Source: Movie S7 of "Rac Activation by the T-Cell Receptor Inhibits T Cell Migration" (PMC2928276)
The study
The authors work with cultured human T cells, activated with phytohemagglutinin and IL-2. They stimulate the T-cell receptor with antibodies to CD3, or express mutant proteins, and study cell shape, movement and the cytoskeleton on surfaces coated with ICAM-1, a ligand for the T-cell integrin LFA-1. Rac1 is a Rho-family GTPase that regulates the cytoskeleton.

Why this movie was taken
It shows a live T cell carrying GFP-Rac1-L61, a constitutively active form of Rac1 fused to GFP, introduced by nucleofection. The cell is on ICAM-1. Left panel: GFP fluorescence, reporting where the GFP-Rac1-L61 protein is (not a sensor of Rac activity). Right panel: phase contrast of the same cell. One frame every 5 s for 150 s (30 frames). No clock or scale bar is visible in the frames supplied; the methods describe a 100x objective for live GFP imaging.

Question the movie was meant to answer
What shape does a T cell expressing constitutively active Rac1 have on ICAM-1, how does its outline change over time, and does the cell move?

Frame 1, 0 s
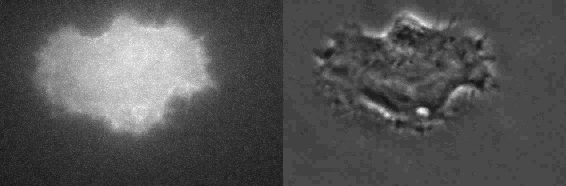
This is an activated human T cell attached to ICAM-1, which its integrin LFA-1 grips. From other work, T cells on ICAM-1 can polarise spontaneously and crawl: Rac-induced actin assembly extends a lamellipodium at the front, while Rho signalling and actomyosin contraction detach the rear and its uropod [PMC2808253]. That division of labour is thought to depend on Rac being switched on locally and off again by GTP hydrolysis. The L61 mutation blocks hydrolysis, so GFP-Rac1-L61 stays GTP-bound wherever it sits, and the experiment asks whether a cell can keep a front, a rear and directed movement under that condition.

At the start the cell is broadly spread and has no obvious single front or narrow uropod. Its margin forms several wide lobes separated by concave bays, with short spiky projections at both ends in phase contrast. GFP-Rac1-L61 fills the whole cell, lobes included, without a strong concentration at one edge; it falls to roughly 60% of the central level in the left end, as expected where a cell thins, so membrane and cytosolic pools cannot be separated. The lobes are probably Rac-driven protrusions and the bays places where the edge is held back or has retracted, but one frame cannot show which edges are moving.

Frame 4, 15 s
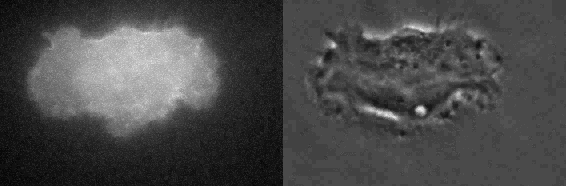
The cell is pushing out at both ends at once while its body barely shifts, so protrusion is running without a single front. At each end a spiky margin gives way to a broader, smoother lobe. These new lobes are dimmer in GFP-Rac1-L61 than the cell centre, as expected of thin lamellae, probably built by branched actin. Meanwhile the central lobe on the upper side sinks back by about 5% of the cell's length and flattens, and the granular cytoplasm beneath it starts to move inward with it. The edge can therefore still withdraw locally even though this Rac1 cannot hydrolyse GTP.

The deep bay beside the lower lobe partly fills. GFP brightens along its rim by 5–10 s, then a thin sheet lies beyond that band and the band fades. This probably marks a membrane fold or ruffle, where stacked membrane would raise the signal without local Rac1 recruitment.

A phase-bright round body near the lower edge hardly moves. It has a GFP-outlined rim at first, suggesting a vesicle, possibly a macropinosome; the rim fades by 15 s, but focus could explain that.

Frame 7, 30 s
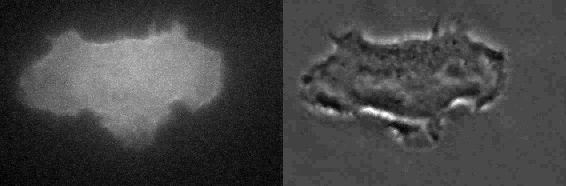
The cell withdraws its upper margin faster than at any other time while its lower lobe pushes out, so the body starts to slide toward the lower lobe, though only by 2–3% of the cell's length in these 15 s. The granular interior shifts the same way, so this is cytoplasm moving and not only the outline changing. The upper margin between the two shoulders sinks by another 6% or so of the cell's length into a shallow concave arc, leaving short spikes on both shoulders, either growing filopodia or retraction fibres. The lower lobe grows into a triangular, thin-tipped sheet, extending faster after 20 s, and its tip drifts sideways. The left end advances and tapers, while the opposite end gains little.

The bay beside the lower lobe stays about as deep but becomes a smooth arc, as would happen if tension, perhaps from actomyosin, held the edge between ICAM-1 adhesions. Withdrawal without GTP hydrolysis by this Rac1 suggests that contraction or loss of adhesion acts alongside it.

No lobe gains GFP-Rac1-L61; all stay dimmer than the cell centre. The round phase-bright body disappears between 25 and 30 s; emptying, fusion or loss of focus are possible. The overall GFP dimming is probably bleaching.

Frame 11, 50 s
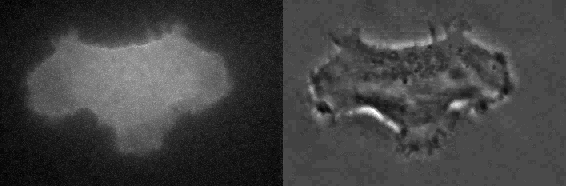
The cell trades protrusion between its lobes instead of committing to one. The left end, advancing in my last note, now pulls back at its tip and becomes blunt while its lower corner spreads. The opposite end pushes out by a similar small amount. The spiked tips of both upper shoulders stay put, but the body between them keeps sliding, its centre moving about another 3% of the cell's length, mainly toward the lower lobe. The cell's area hardly changes meanwhile, so protrusion and withdrawal are balanced.

The lower lobe changes most: by 35 s its pointed tip is squaring off, and it then lengthens slowly with a dark, jagged edge in phase, probably a ruffling lamellipodium. The bay toward the right end partly fills with a thin, dim sheet after its rim brightens around 40 s, repeating the earlier fold-then-sheet pattern. The other bay rounds inward.

The upper arc keeps sinking, more slowly than before, with a thin GFP rim; edge-on or folded membrane could explain it without active protrusion. The shoulder spikes hold position as the edge between them withdraws, which favours anchored retraction fibres over growing filopodia.

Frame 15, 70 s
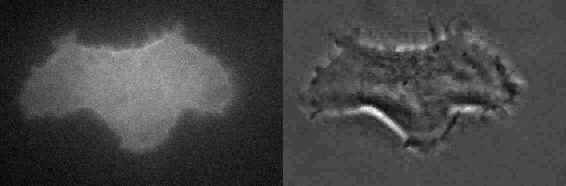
The cell now pushes its two ends apart while the lower lobe stalls, so it widens slightly along its long axis without choosing a direction. The left end, which was pulling back in my last note, extends again as a dim sheet at its lower corner. The opposite end also gains a little and spreads downward, becoming more pointed. Opposed protrusions like these would partly cancel as traction, and the slide of the body slows: its interior creeps only 1–2% of the cell's length toward the lower lobe and right end.

The lower lobe no longer lengthens. Its tip first gathers into a thick dark band in phase at 55–65 s, with a matching bright GFP rim at 60–65 s, then becomes smoother and rounder. This is probably a ruffle that folded up as the edge stopped advancing and then subsided; stacked membrane would brighten GFP-Rac1-L61 there without recruitment. A dark line along its right flank at 70 s may be a new fold, but GFP shows no matching rim.

Between the lower lobe and the right end, the ragged margin gives way from 60 s to a straighter edge with a lengthening phase halo, suggesting a steeper or tauter boundary. The upper arc sinks only slightly further, and its shoulder spikes stay anchored.

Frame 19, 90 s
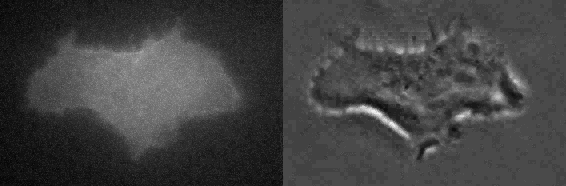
The cell reverses its left end again while the opposite end keeps advancing, and its contents start to follow. From 80 s the left end draws back slightly and its margin smooths. The right end extends into a pointed lower corner, backed by a thickening dark band and bright halo in phase, probably a steeper edge or fold. The interior drifts about 2% of the cell's length toward the right end and lower side, and GFP-Rac1-L61 falls where the left end joins the body while it rises toward the right end, as a shift of cell thickness would cause. Both upper shoulder tips stay anchored, so this is internal redistribution and edge exchange more than crawling.

The dark line on the lower lobe's right flank is gone by 75 s and a thin, GFP-dim sheet spreads beyond it, turning the bay into a slanting edge. That supports a fold opening into a lamella, this time without a GFP-bright rim beforehand. The lobe also narrows to a point and resumes slow lengthening; a sharp fold at its tip at 90 s suggests renewed ruffling, so its stall was temporary.

Across the lobe, the other bay keeps its smooth, probably tensioned edge. The upper arc has nearly stopped sinking.

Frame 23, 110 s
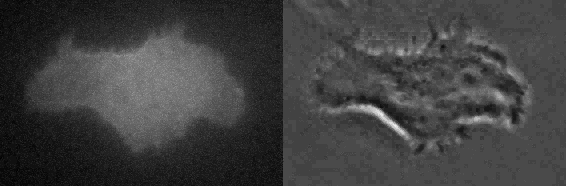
The cell now concentrates its protrusion at the right end, which changes from a pointed corner into a broad, rounded lobe. It gains little in length but spreads downward, mostly from 100 s, while the flank above it bulges slightly outward. The single thick dark band there in phase gives way to several ridges, with new paired dark and bright lines along the upper flank by 105–110 s. These are probably ruffles, made where Rac-driven actin lifts or folds membrane that is not held by ICAM-1 adhesion. GFP-Rac1-L61 is not enriched along them, so local accumulation of the protein does not explain where the cell ruffles.

The lower lobe's renewed lengthening did not last: its tip fold is lost by 100 s, and the tip draws back slightly, broadening into a blunt edge with short spikes. As its neighbour spreads, a bay re-forms between them.

The outlines of the left end, upper arc and shoulders barely change, yet the cytoplasm moves: much of the interior slides 2–5% of the cell's length toward the right end, and GFP falls further where the left end meets the body, leaving that end as a thin sheet. The one-sided activity thus shifts the cell's contents without releasing its opposite end, probably because adhesions there still hold.

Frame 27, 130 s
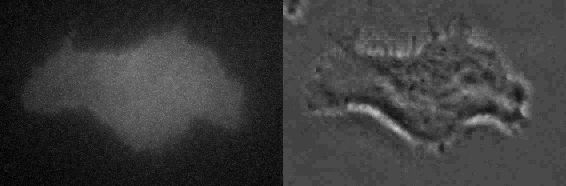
The cell's burst of activity at the right end now subsides: its outline is remodelled, but it gains almost no length. The paired ridges along the upper flank fade by 120 s, and that flank flattens into a more slanting edge. The broad lobe breaks into a notched margin, briefly pointed at 115 s, with dark folds confined to its tip and a lower corner reaching downward by 130 s. The flank ruffles probably flattened or collapsed without becoming stable protrusion, so even with this Rac1 locked in GTP, each ruffle is short-lived.

The lower lobe loses most of its spikes and rounds off, while the bay beside it becomes a smooth, haloed arc, like the earlier bays that were probably under tension. At the opposite end, the margin's dark border weakens and its lower corner spreads slightly as a thin, GFP-dim sheet.

The drift of the interior toward the right end stops, in step with the loss of ruffling there. GFP-Rac1-L61 remains unequal, about half the central level in the thin left end and nearly as bright as the centre toward the right, which reports where the cell is thick and not necessarily where Rac1 gathers. The upper shoulders hold position, so the cell still does not crawl.

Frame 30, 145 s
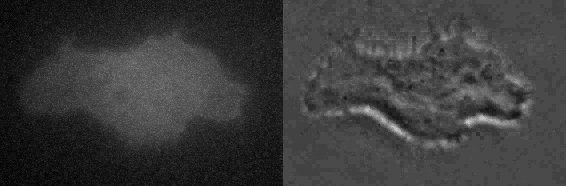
The cell ends the movie still exchanging edge between its lobes instead of crawling. The right end pulls its lower corner back, mostly by 140 s, so the arched bay beneath it becomes a flatter, haloed edge; a faint GFP rim there is probably folded or thickened membrane. Next to it, the lower lobe loses its last dark spike by 135 s and spreads sideways into a broad, blunt front with a beaded margin, probably a low lamella. The left end creeps outward and regains a dark phase border from 140 s, so the opposite ends still act independently.

The upper shoulders and their anchored spikes hold position, and the interior no longer drifts. Over 145 s the cell's centre has moved only about a tenth of its own length, first toward the lower lobe and then toward the right end, and the cell has kept a broad, multilobed outline without a lasting front or uropod. In other work, the activated T cells that migrated on ICAM-1 averaged about 5 µm per minute, but most did not migrate at all [PMC3428288]. Rac1 locked in GTP and not gathered at any one edge probably permits protrusion all round but gives no directional bias, though a single cell cannot prove this.

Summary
On ICAM-1, a crawling T cell normally confines Rac-driven actin assembly to its front and contraction to its rear. This cell carries GFP-Rac1-L61, which cannot hydrolyse GTP and gathers in no lobe; its signal is highest over the thick centre. The cell protrudes at several lobes while withdrawing elsewhere. By 30 s both ends have extended, the lower lobe has become a triangular sheet, and the upper central lobe has sunk into an arc that deepens mostly by 50 s and little after 90 s. The body slides toward the lower lobe over the same first minute. The lower lobe then ruffles and stalls (55–70 s), briefly lengthens (90 s) and blunts (110 s). The left end repeatedly advances and retreats. The right end advances until about 100 s, ruffles strongly at 105–110 s, then subsides; as it advances, the interior drifts toward it and the left end thins, until both stop after 110 s. By 145 s the cell is longer along its long axis, mostly since the first 30 s, but its upper shoulder tips have held position. Its area hardly changes after about 20–30 s, so protrusion is matched by withdrawal, probably through actomyosin tension and adhesion turnover, while protrusion lacks a lasting direction. GFP dims overall by about half, probably from bleaching.

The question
The cell is broad, flat and multilobed, with concave bays, shoulder spikes and no stable front or uropod (0, 30, 70, 110 and 145 s). Its outline changes within 5–15 s as lobes extend, ruffle, blunt or withdraw; compare 0 with 30 s, and 70 with 110 s. It moves little: its centre and interior shift about a tenth of the cell's length in 145 s, mainly toward the lower lobe in the first minute and then toward the right end until 110 s, while its shoulder tips stay anchored. In the same paper's movies, a control T cell carrying EB3-GFP keeps one lamellipodium and a tapered rear and advances about 0.3 of its length in 145 s, and an IgG-treated cell crawls more than two lengths in under two minutes. A CD3-activated cell stays in place with a wide thin margin, more like this one. The movie answers clearly for this cell. It answers only partly for such T cells generally, because these are single cells, no GFP-only control is shown, there is no scale, and most activated T cells on ICAM-1 did not migrate in another study [PMC3428288].

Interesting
1. Smooth arcs form between lobes while the shoulder spikes stay fixed (30–145 s). Contractility may persist between anchored adhesions despite active Rac1; in other immune cells, Rac-driven protrusion raises membrane tension and activates Rho at the opposite side [PMC13279283]. I am moderately sure; test by imaging myosin II, a Rho sensor and LFA-1 while adding blebbistatin or a ROCK inhibitor.

2. Bays often fill after a bright GFP rim or dark phase fold appears (5–15, 40–50 and 70–75 s). Folded membrane may unfold into a lamella and supply its surface. I am fairly sure of the sequence but unsure of the mechanism, since the GFP rim was absent at 70–75 s. Test with a membrane dye, an actin reporter and TIRF or 3D imaging.

3. Activity shifts between lobes at nearly constant area, and the right end's flank ruffles (105–110 s) without GFP-Rac1-L61 enrichment. Limiting actin, WAVE or Arp2/3, or membrane tension, which limits actin assembly in neutrophils [PMC4900667], may decide where edges advance. My confidence is low, because widefield GFP could hide a membrane pool. Test with WAVE and actin reporters, Arp2/3 inhibition, and edge-velocity correlations across many cells.

4. The interior drifts toward the right end as that end advances, and the left end is left as a thin sheet without detaching (70–110 s). The cell may generate traction but fail to release its other adhesions. I am sure of the drift but not of the cause; test with LFA-1 adhesion imaging and traction measurement.

